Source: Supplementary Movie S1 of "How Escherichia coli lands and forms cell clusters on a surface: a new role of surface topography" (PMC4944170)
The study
The authors grow E. coli on silicone (PDMS) surfaces carrying 5 µm tall parallel protruding lines of different widths, and on flat PDMS, and ask how the surface shape affects the way cells attach, orient and form biofilms.

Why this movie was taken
It is part of the tracking of single cells during attachment. It shows a wild-type E. coli cell (RP437/pRSH103, constitutively expressing the red fluorescent protein dsRed) tethered on top of a 20 µm wide line, the widest tested. The single panel is a cropped, processed fluorescence time-lapse shown in grey on black; the line itself is not visible. Red outlines are ellipses fitted automatically by the tracking software ACTIVE, used to find each cell's centre of mass. Axis numbers appear to be pixels (the paper gives 0.16 µm per pixel for its tracks). Other faint cells are planktonic and not the focus. Images were collected over 198 s; no clock is printed, and many file frames are repeats.

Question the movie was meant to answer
How do the body and centre of mass of a cell tethered on top of a wide line behave over time?

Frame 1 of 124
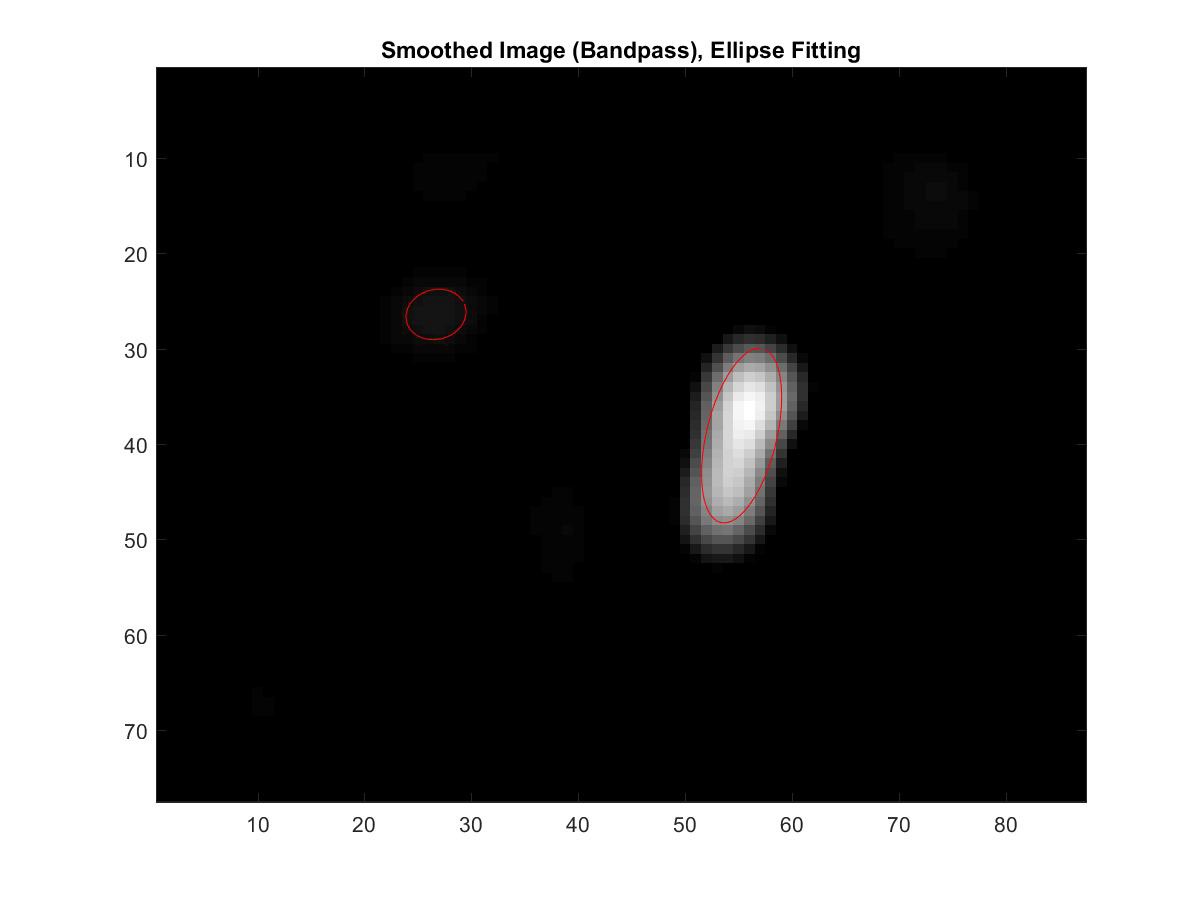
A single E. coli is in the first stage of surface life, held on the silicone line top but not yet necessarily fixed along its whole length. In other work, swimming E. coli are driven by several flagella, each turned by a proton-powered rotary motor at its base. If a filament sticks to a surface, its motor turns the body instead, so the cell pivots or spins around the anchor, while type 1 fimbriae and other adhesins can pin the body down. The movie will show whether this cell's body still moves and whether its centre of mass circles, wobbles or stays put, which indicates how tightly and where it is held.

Cytoplasmic dsRed fills the cell and outlines a rod roughly 3 to 4 µm long, lying largely parallel to the surface. One half is brighter, perhaps because that end sits closer to the focal plane and the body is slightly tilted, though uneven dsRed or an early stage of division could also contribute; no constriction is resolved. The much fainter cells nearby are planktonic, probably out of focus above the surface, and one has also been fitted by the tracker. A single frame cannot reveal the anchor point or whether the motors are turning.

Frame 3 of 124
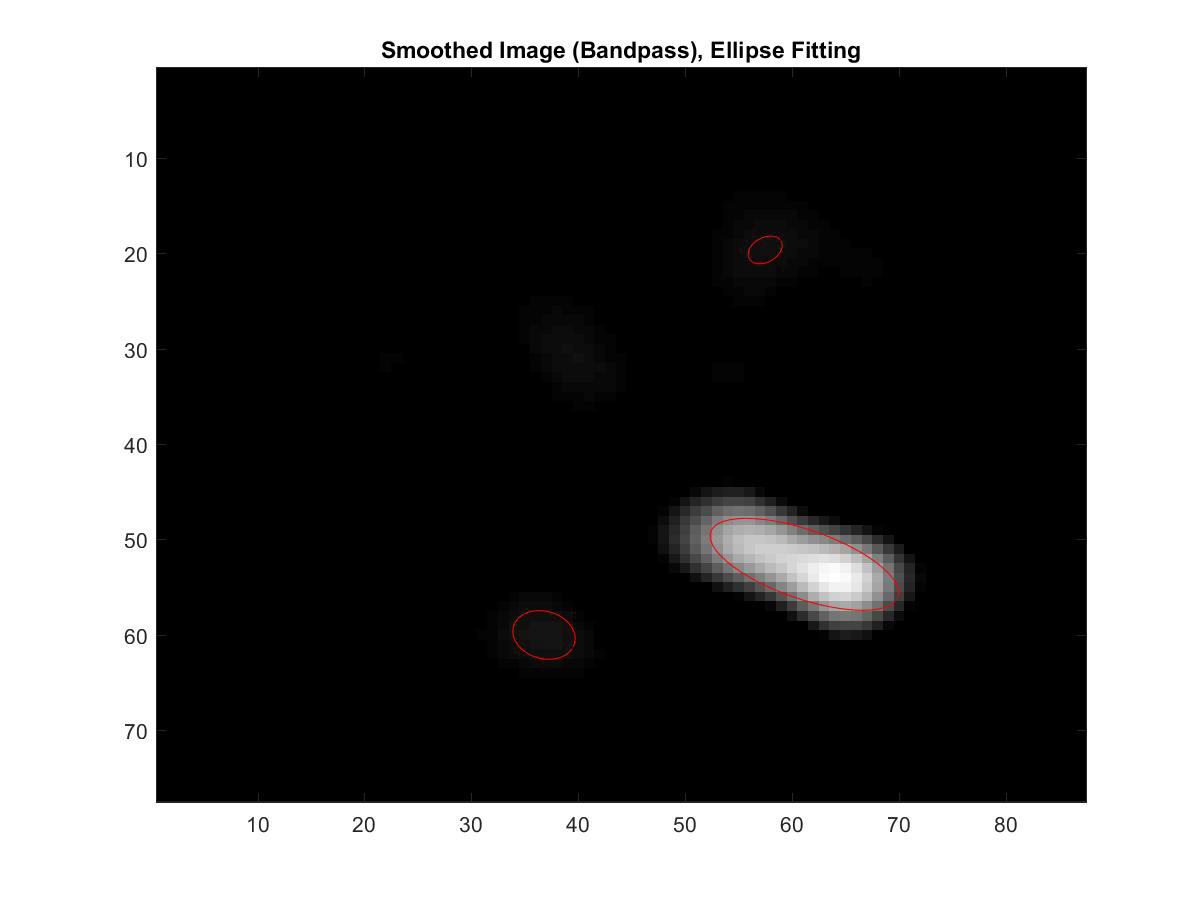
The cell is held near one pole and pivots about that anchor, so it is not glued along its length. The anchored pole stays within a fraction of a micrometre of the same spot while the free pole swings round by roughly 100°, in a step of about 25° and then one of nearly 80°. This carries the centre of mass about 2.4 µm along an arc, as expected if it lies a half-length from a polar attachment.

A stuck flagellum with its motor turning the body would probably produce this. Flow or the cell's other flagella could also swing it around a polar adhesin, but Brownian turning alone fits poorly: a rod this long hinged at its end would probably wander only some 15–25° between images about 1.6 s apart. The sampling may be too slow to reveal direction: in other work tethered E. coli turn about four times per second on average [PMC6079164], so whole turns or reversals could be missed.

The brightest part is toward the free pole at the start and end, but more central midway, hinting that the body also tilts. The faint planktonic cells change position between frames, as unattached cells would.

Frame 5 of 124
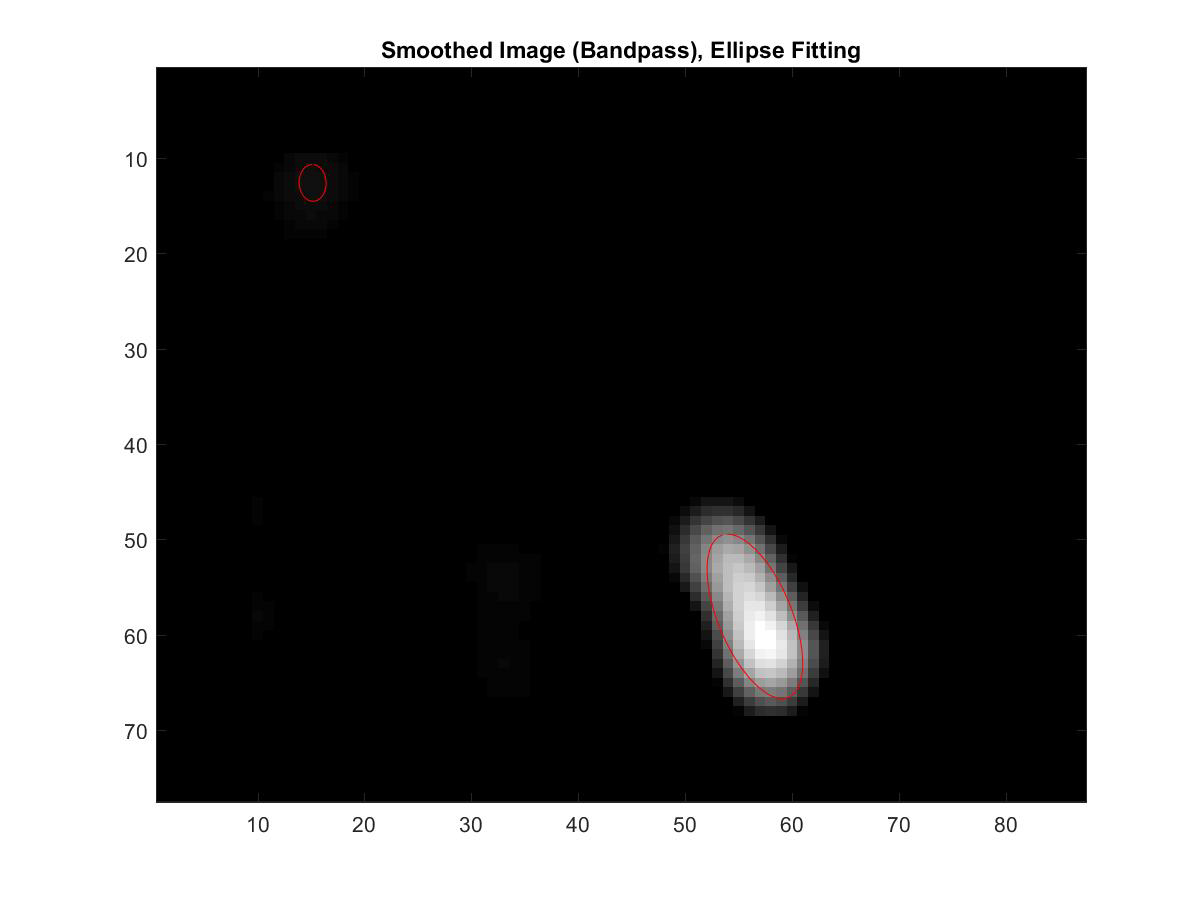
The cell is still held by the same pole and keeps pivoting about it, so the attachment has survived without spreading along the body. The free pole swings about 50° in one apparent direction, roughly 35° and then 15°, while the anchored pole shifts by no more than a few tenths of a micrometre. The centre of mass is carried a little over 1 µm along an arc, close to what a rigid rod hinged at one end would give.

The rod's projected length barely changes, so this swing is mostly parallel to the line top. The free half stays brighter in dsRed as the cell turns, so a lasting slight tilt or uneven dsRed is likely.

The unequal steps do not establish that a motor is slowing. A motor-driven tether or passive swinging around a polar adhesin could give the same positions, and whole turns between images would be missed.

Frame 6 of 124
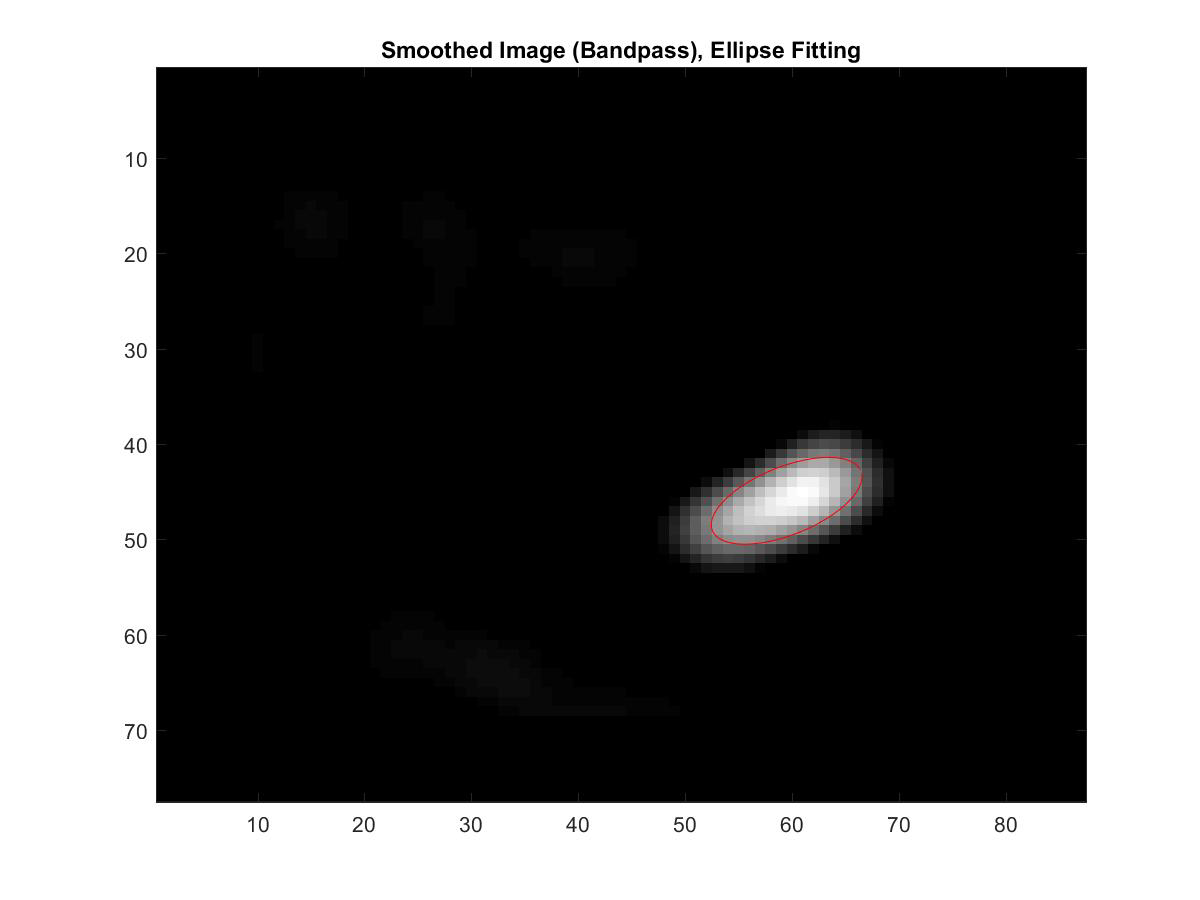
The cell stays hinged at the same pole, and its free end makes another large swing. That pole keeps its place to within a few tenths of a micrometre while the rod turns by about 90 to 95° (or the complementary way round), carrying the centre of mass roughly 2 µm around the anchor. The polar bond therefore still bears load and permits rotation, with no sign of fimbriae or other contacts pinning the rest of the body.

This step is much larger than the 35° and 15° before it, so the motor, if one is driving the cell, was not simply winding down. A fast motor sampled sparsely would give such irregular angles, and so would motor reversals, flow or cell–surface friction. Brownian turning alone would probably need several seconds or more to cover this angle.

The fitted body is slightly shorter and its dsRed peak more central, so the rod may have tilted a little.

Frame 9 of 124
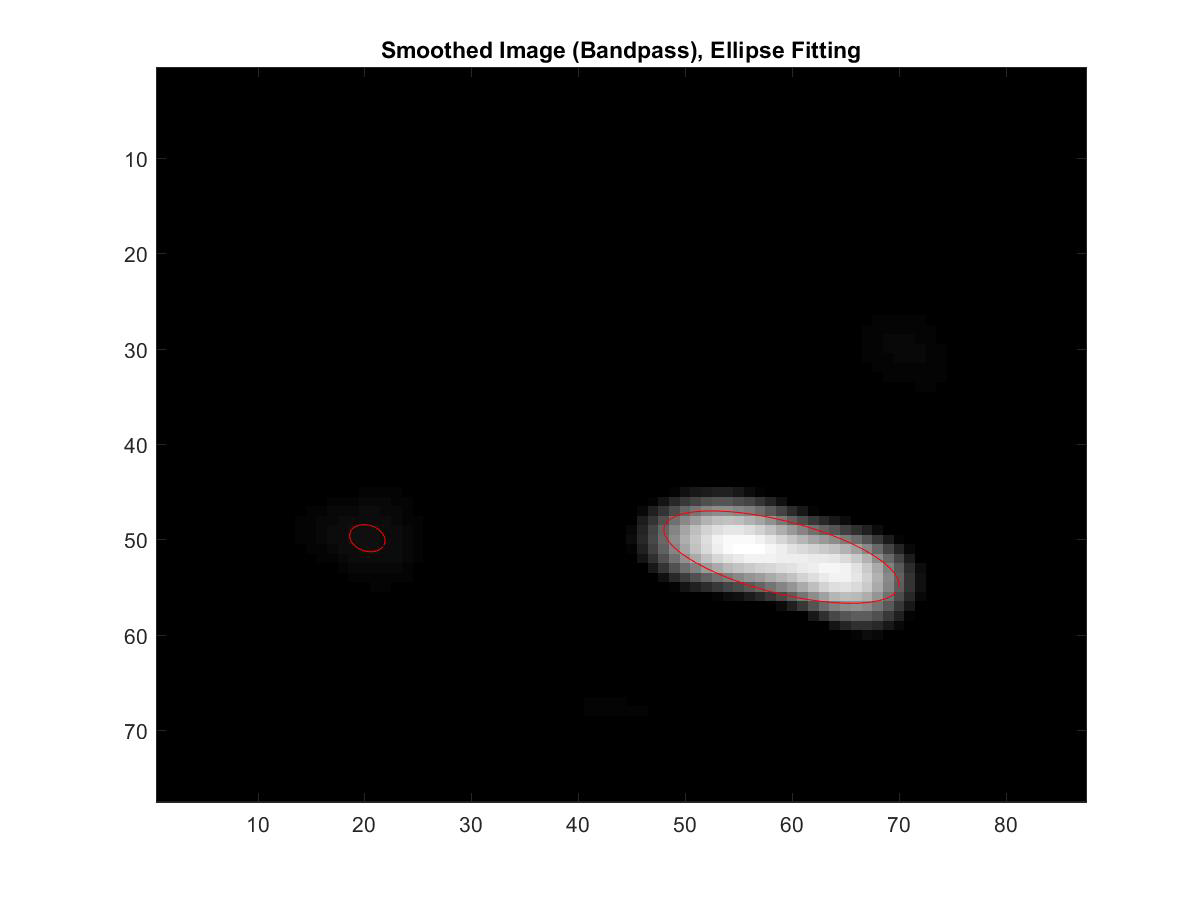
The cell remains tethered by the same pole, but its free end now swings back and forth. The body turns about 35° one way, then about 55° and 25° the other, carrying the centre of mass roughly 0.8, 1.1 and 0.8 µm per step. The held pole strays up to about half a micrometre, suggesting a flexible link or an anchor slightly inboard of the pole. A flagellar motor switching direction could explain the apparent reversal, as could passive swinging or whole turns missed between images.

The rod also rocks out of the surface plane. Its fitted length rises from about 2.5 to 3.3 µm within one step and then reaches 3.6 µm, far too fast for growth, so it was probably tilted more than the "little" I suggested earlier and has now lain flatter. The dsRed peak then moves to the anchored half, so fixed uneven dsRed cannot alone explain the brighter free end. The faint mid-body dip could be early division, but one image cannot establish that.

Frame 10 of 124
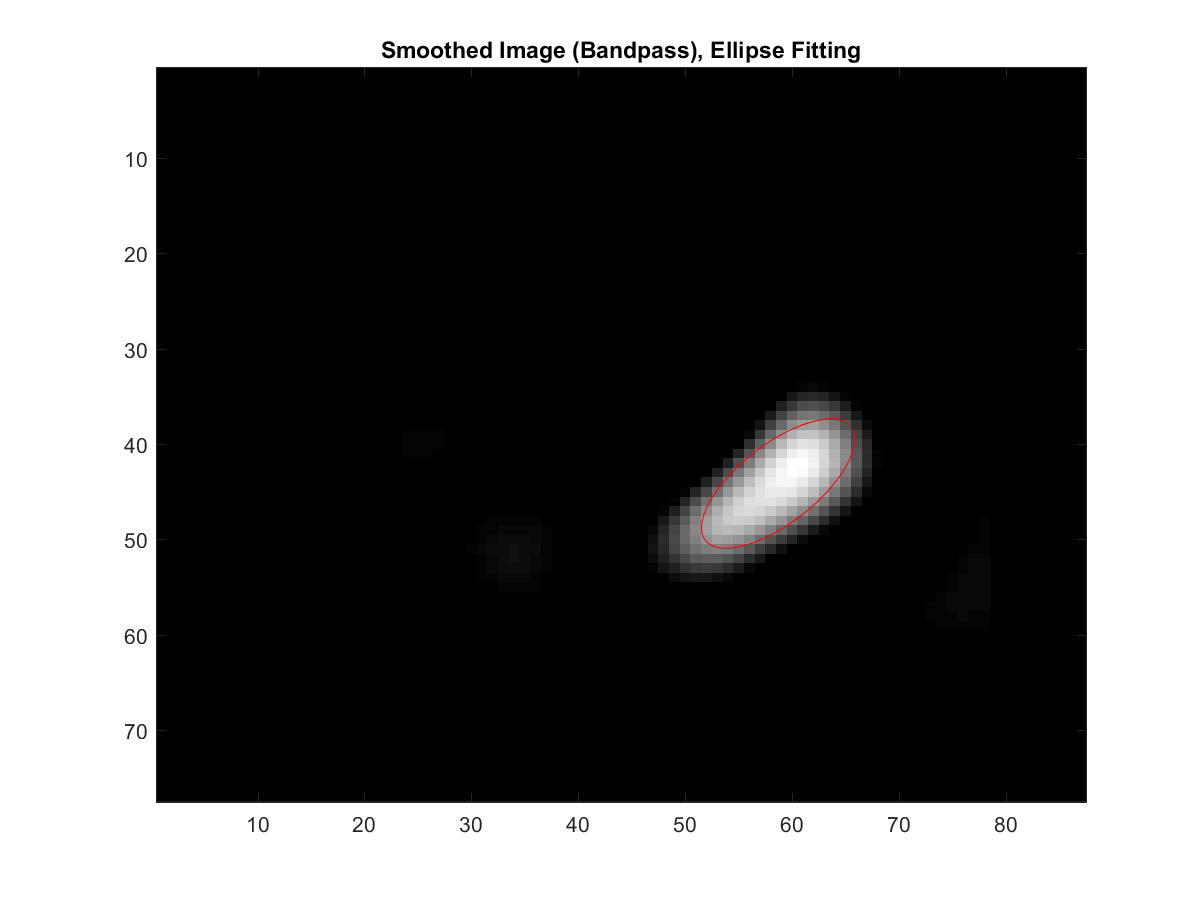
The cell stays hinged at the same pole and makes another sizeable swing, so its attachment is still a single rotating point rather than a contact along the body. The free pole sweeps about 55° (or the complementary way round), travelling nearly 3 µm, while the held pole stays within roughly half a micrometre. The centre of mass is carried about 1.3 µm. A tethered flagellar motor could drive this, but one sparse step does not exclude passive swinging around a polar adhesin.

The body also seems to have tipped out of plane again. The fitted length falls from about 3.6 to 2.9 µm, although part of that drop arises because the ellipse now misses the dimmed anchored end, biasing the tracked centre slightly outward. The dsRed peak returns to the free half, consistent with rocking through focus. The mid-body dip is gone, which weakens the early-division idea, though tilt could hide a shallow constriction.

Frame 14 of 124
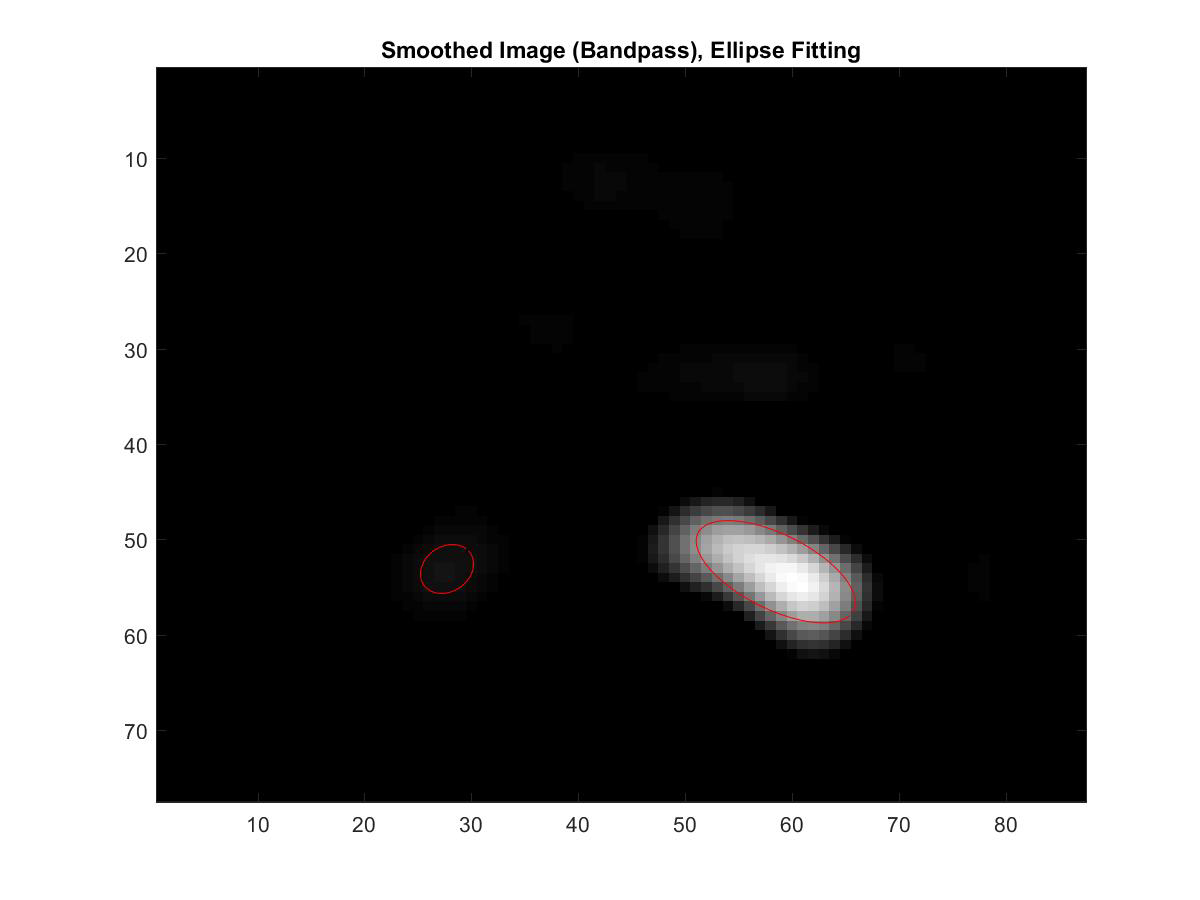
The cell remains tethered near the same pole, and its free end swings in alternating directions: about 30° one way, 50° back, 30° forward, then a larger 75° back. The centre of mass shifts by roughly 0.6–0.9 µm in the first three steps and 1.7 µm in the last. A motor that reverses, as chemotactic *E. coli* motors do, could produce this, but passive swinging or missed whole turns fits the same positions.

Early on, the held end briefly reaches about 1 µm beyond its usual place, then returns. The body looks longer (about 4 µm fitted, then 2.5–3.1 µm) and wider, with dsRed peaks near both ends and a dimmer middle. The cell may have moved during the exposure; a flexible tether or an anchor inboard of the pole could also let that end stray. The mid-body dip's return means I discounted early division too readily, but because it vanishes again, motion or tilt remains at least as likely.

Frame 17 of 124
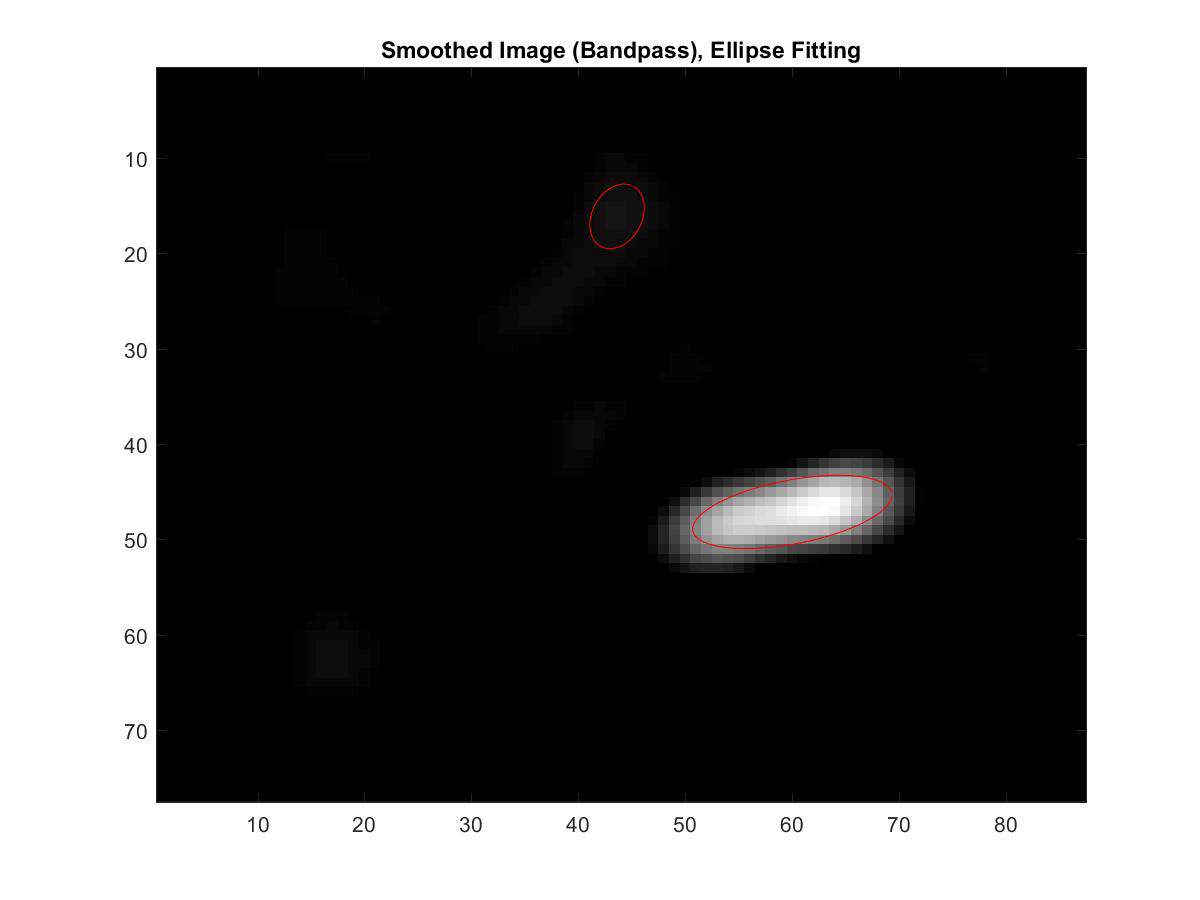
The polar tether is still intact and free to rotate: the cell almost holds its heading for one step, then swings about 40° one way and roughly 85° back. The held pole stays within about 0.3 µm, so the earlier excursion of that end was temporary and the surface bond was neither lost nor moved. The centre of mass shifts only about 0.2 µm in the near-still step, then roughly 0.8 and 1.9 µm as the body swings.

The near-still step could be a motor pause, brief contact of the body with the silicone, or one or more whole turns that happened to end at almost the same angle. The large swings that follow argue against lasting attachment along the body, but do not separate motor reversals from passive swinging.

The fitted length varies only modestly, about 2.7–3.0 µm, so the motion is mostly parallel to the surface. The dsRed peak stays in the free half and no clear mid-body dip returns, again weakening the early-division idea.

